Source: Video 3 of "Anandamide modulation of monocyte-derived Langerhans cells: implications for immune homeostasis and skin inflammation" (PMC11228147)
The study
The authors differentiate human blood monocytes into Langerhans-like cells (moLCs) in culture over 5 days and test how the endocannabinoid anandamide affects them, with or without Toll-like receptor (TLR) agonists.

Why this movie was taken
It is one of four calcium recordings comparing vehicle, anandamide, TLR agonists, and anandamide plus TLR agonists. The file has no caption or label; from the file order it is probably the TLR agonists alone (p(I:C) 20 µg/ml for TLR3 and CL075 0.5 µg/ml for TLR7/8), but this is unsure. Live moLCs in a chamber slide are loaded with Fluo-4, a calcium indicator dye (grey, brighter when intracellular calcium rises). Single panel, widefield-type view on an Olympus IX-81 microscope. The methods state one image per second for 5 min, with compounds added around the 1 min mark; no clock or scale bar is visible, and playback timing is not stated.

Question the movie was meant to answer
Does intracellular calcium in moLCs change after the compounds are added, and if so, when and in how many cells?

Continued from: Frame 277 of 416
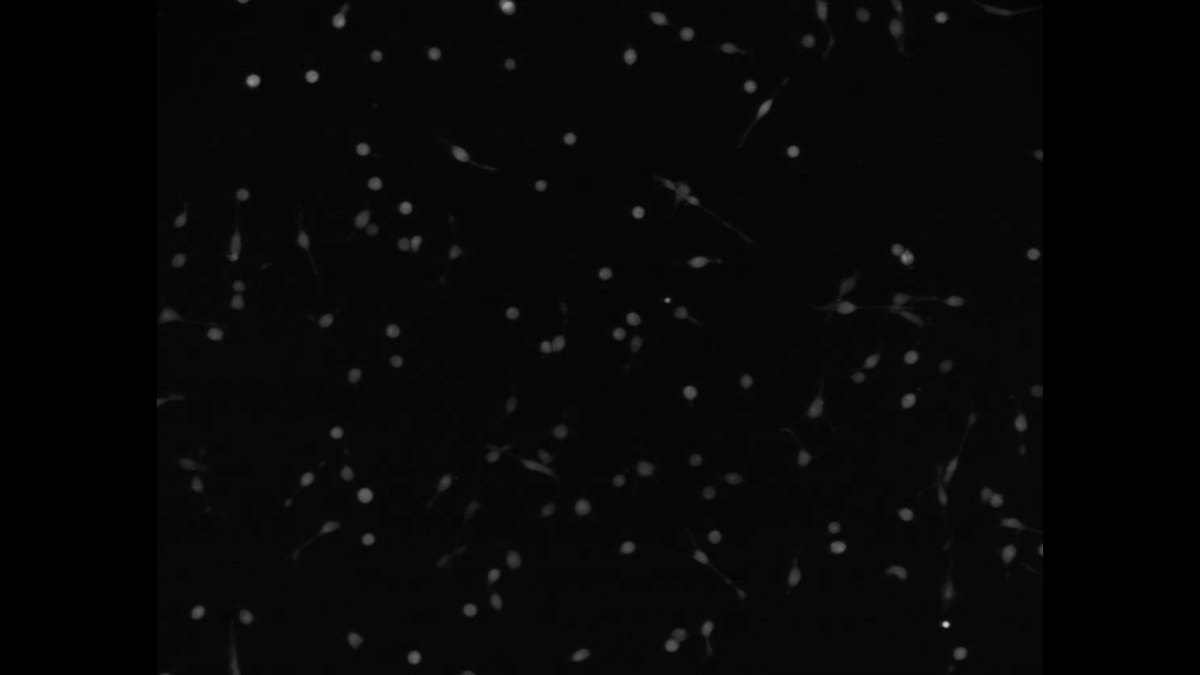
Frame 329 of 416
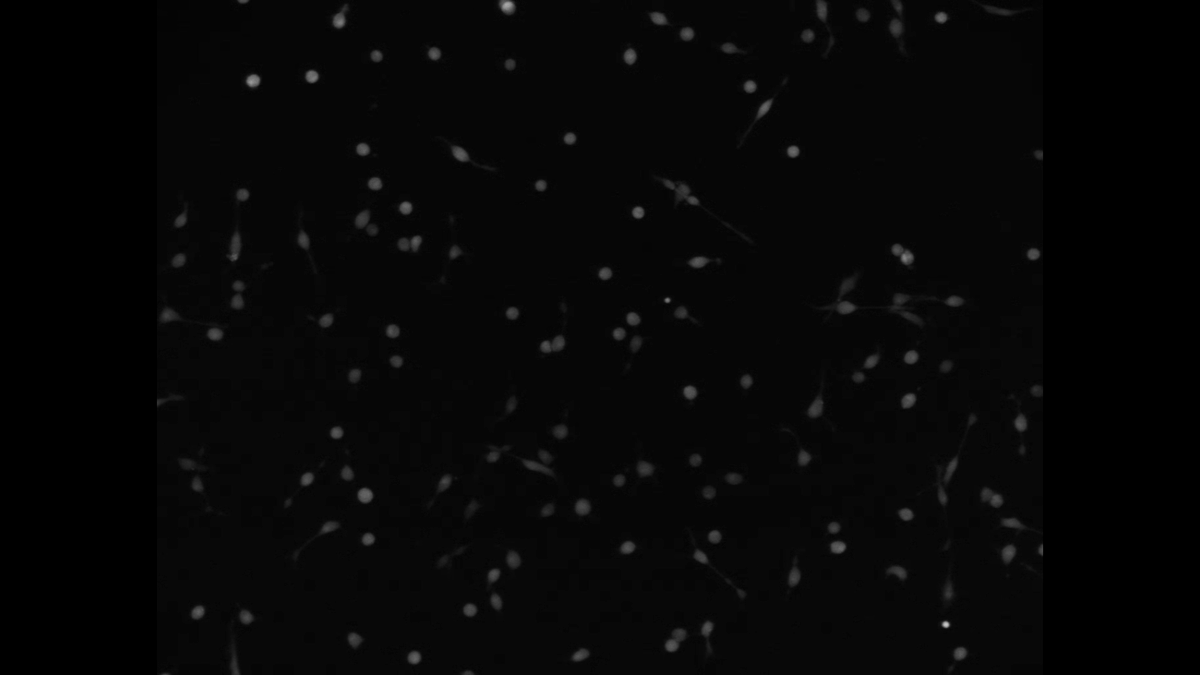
One moLC now begins to leave resting calcium while the others stay there. An isolated rounded cell near the upper edge, some ten cell diameters from the drifting cell, goes from about 8% to 18% above its own early Fluo-4 level and so moves out of the spread of its neighbours. Its rise is slow and touches no other cell, so it looks like a private change in calcium balance, or the start of membrane leakage, rather than a shared receptor response. The rest of the population changes by only one or two percent, and the touching spindle cells show no shared rise. If the disturbance near frame 40 was the addition, this is 2.3 to 3.5 min after it. If TLR ligands are present, a delayed store-operated calcium entry in the whole population becomes still less likely.

The formerly drifting cell moves about 0.4 of its diameter in the same direction, close to its pace over frames 202 to 254. If it is about 12 µm wide, it moves roughly 7 to 11 µm/min, within the range of leukocyte crawling. It stays round, with no visible leading process, so weak residual flow or rolling remains likelier than migration. Its calcium also stays steady.

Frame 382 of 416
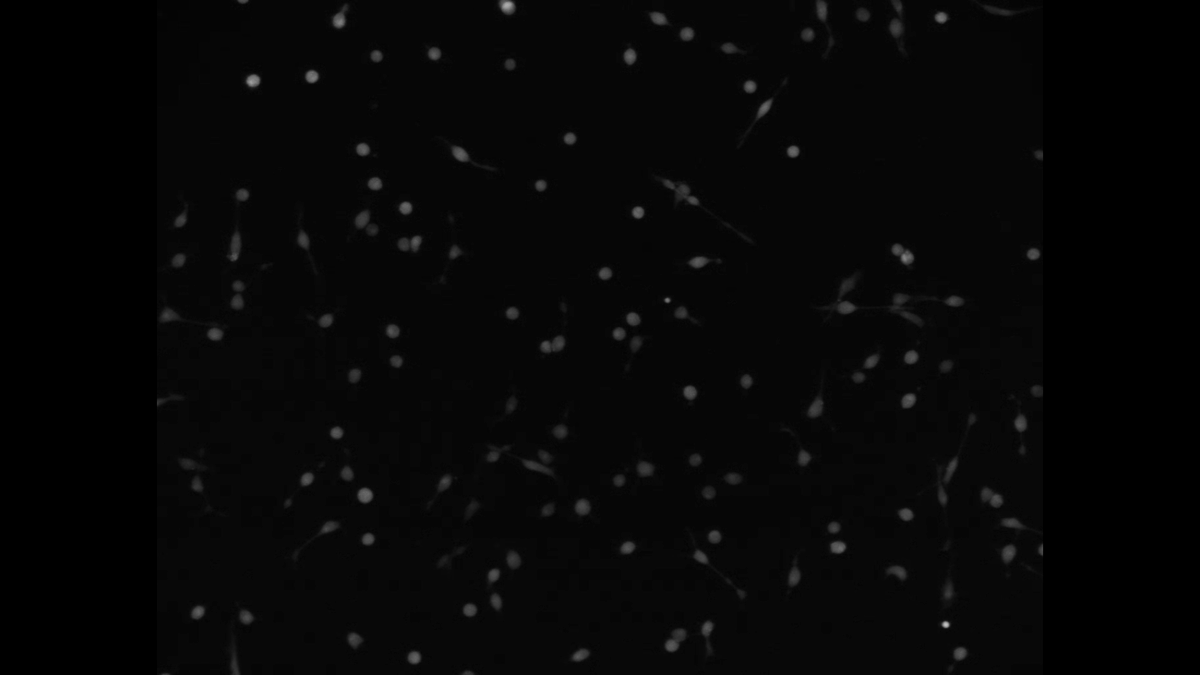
The rounded cell near the upper edge keeps raising its calcium, or is losing its hold on it. Its Fluo-4 steps up to about 25% above its early level by frame 341, holds there until about frame 370, then climbs again to about 30%. A step and a pause fit store release or channel opening in one cell better than a simple slow drift, though early membrane damage could also come in stages. All other attached moLCs stay near their own level, with at most a slow creep of a few percent shared by rounded and spindle-shaped cells, and the processes neither extend nor retract visibly. If TLR ligands are present, roughly 2.7 to 4.1 min after the likely addition still brings no population plateau; MyD88 or TRIF signalling could continue unseen by this dye. Failed delivery and unresponsive cells remain possible.

The formerly drifting cell has nearly stopped, advancing only about a tenth of its diameter at most, compared with about 0.4 over the previous interval of equal length. It stays round, with no visible leading process and steady Fluo-4. This renewed slowing favours dying flow or weak attachment over steady crawling, although a migrating cell could also pause.

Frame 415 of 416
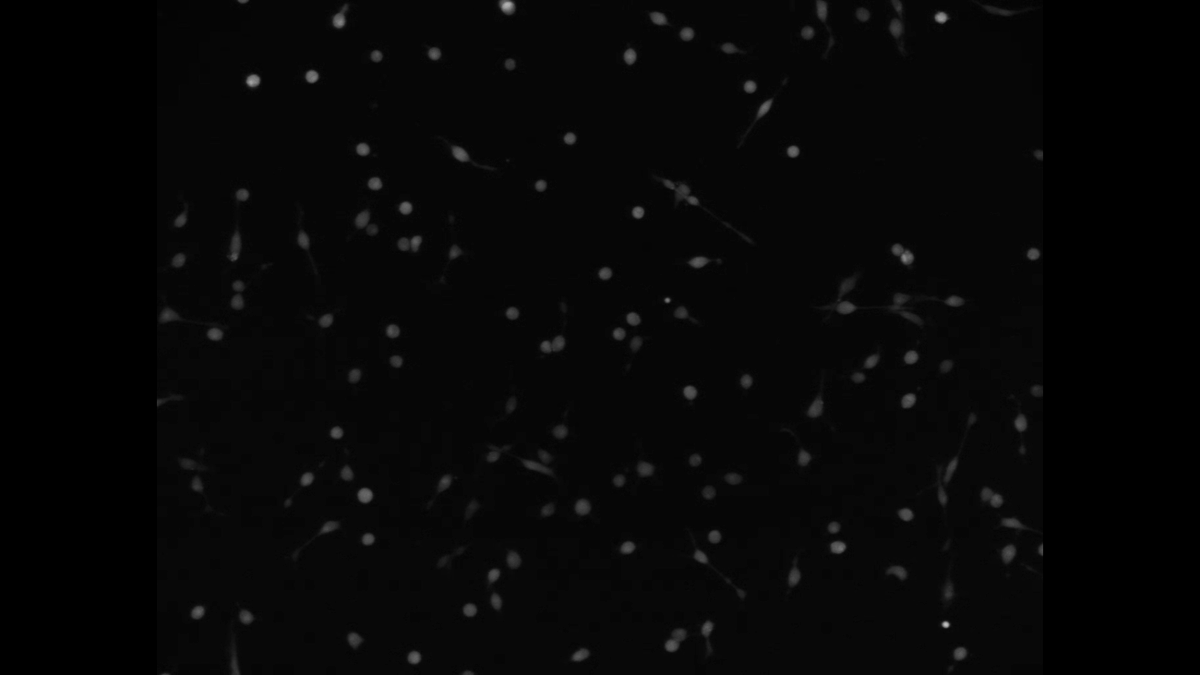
One moLC ends the recording with clearly raised calcium. The rounded cell near the upper edge goes from about 30% to nearly 80% above its early Fluo-4 level, climbing faster and faster and still rising at the last frame. Its outline keeps the same size while its total signal grows, so a focus change cannot account for it. An unchecked rise like this could be calcium entry through open channels, or an injured membrane letting calcium in before the dye leaks out. It is one cell in more than a hundred and its neighbours do not follow.

The other rounded cells, spindle cells and the touching branched group stay close to their own levels, about 4 to 5% above the start at the median and about 20% above in the next brightest. This slow creep is as likely to be dye or focus as calcium. The formerly drifting cell shifts by about a seventh of its diameter and stays round. If the disturbance near frame 40 was the addition, 3 to 4.5 min have passed, or longer if the images are more widely spaced. If this is the TLR-agonist recording, p(I:C) and CL075 did not drive a large population store release followed by lasting STIM–Orai entry on this timescale. In other myeloid cells, endosomal TLR signalling changes gene expression over hours, so such silence would not mean that TLR3 or TLR7/8 was inactive. A vehicle recording could look the same, so the movie alone cannot identify the treatment.

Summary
Resting moLCs keep cytosolic calcium low by balancing leak with pumps. Phospholipase C signalling can release ER calcium through IP3 receptors, and STIM–Orai entry can sustain the rise. TLR3 and TLR7/8 act mainly from intracellular compartments [PMC3229609], through TRIF and MyD88, and need not use this route.

More than a hundred rounded and spindle-shaped cells held nearly constant Fluo-4 through frames 1–415, with no shared spike, wave or plateau; the median cell ended about 4 to 5% above its start. Processes mostly kept their positions, and dye retention argues against widespread membrane damage.

At frames 37–42 the bath was disturbed: a loosely attached rounded cell at the edge was swept away, a fragment was displaced, and a suspended cell came into view. This may be the compound addition. The suspended cell came into focus near a rounded cell by frame 50, slid around it, travelled about seven more cell diameters by frame 149, and was nearly stationary by 415. Dying flow probably carried it.

One rounded cell near the upper edge left baseline from about frame 300, stood at about 18% by frame 329 and 30% by 382, and was nearly 80% up and still climbing at 415.

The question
The movie answers mostly with a no. Calcium does not change in the population: after the disturbance near frame 40, frames 67 to 415 match the earlier baseline to within a few percent in most cells. One cell of about 118 shows a clear rise, beginning minutes after the likely addition, so I would not attribute it to the compound.

The file repeats images and holds only about 200 distinct ones, so the likely addition falls about 20 to 30 s in at one image per second or over five minutes, and at one minute only if the images are about 3 s apart. Small rises remain possible. No stimulus in this dish proves that these cells could respond, but in two of the paper's other three recordings (Videos 2 and 4) several cells brighten two-fold or more, so such cells and dye can report a rise. Video 1 is much quieter than those two, with only a slow creep in most cells. That pattern fits file order, with anandamide in Videos 2 and 4, but none of the files is labelled. The silence here fits TLR agonists, but also vehicle, and does not mean TLR signalling was inactive.

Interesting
1. The late rise in one rounded cell is accelerating and unresolved when recording stops. Its outline does not change, so focus is an unlikely cause; a spontaneous transient and loss of membrane integrity both remain. Longer recording, a ratiometric dye and a viability dye would separate these.

2. Rounded and spindle-shaped cells coexist, and rounded cells are brighter by about a quarter at rest, yet both creep up by the same 4%. Shape therefore did not predict any calcium change. The resting difference could be thickness, dye loading or differentiation state. Fura-2 imaging followed by langerin, CD1a and E-cadherin staining of the same cells would test this.

3. Endosomal ligands are not always calcium-silent: in human plasmacytoid dendritic cells, aggregated CpG DNA opens PIEZO1 during uptake and lets calcium in [PMC12824097]. Neither the flow pulse nor any ligand uptake produced a population rise here. Labelled p(I:C) with simultaneous calcium imaging, and a PIEZO1 agonist as control, would show whether moLCs lack this route or had not yet taken up the ligand.

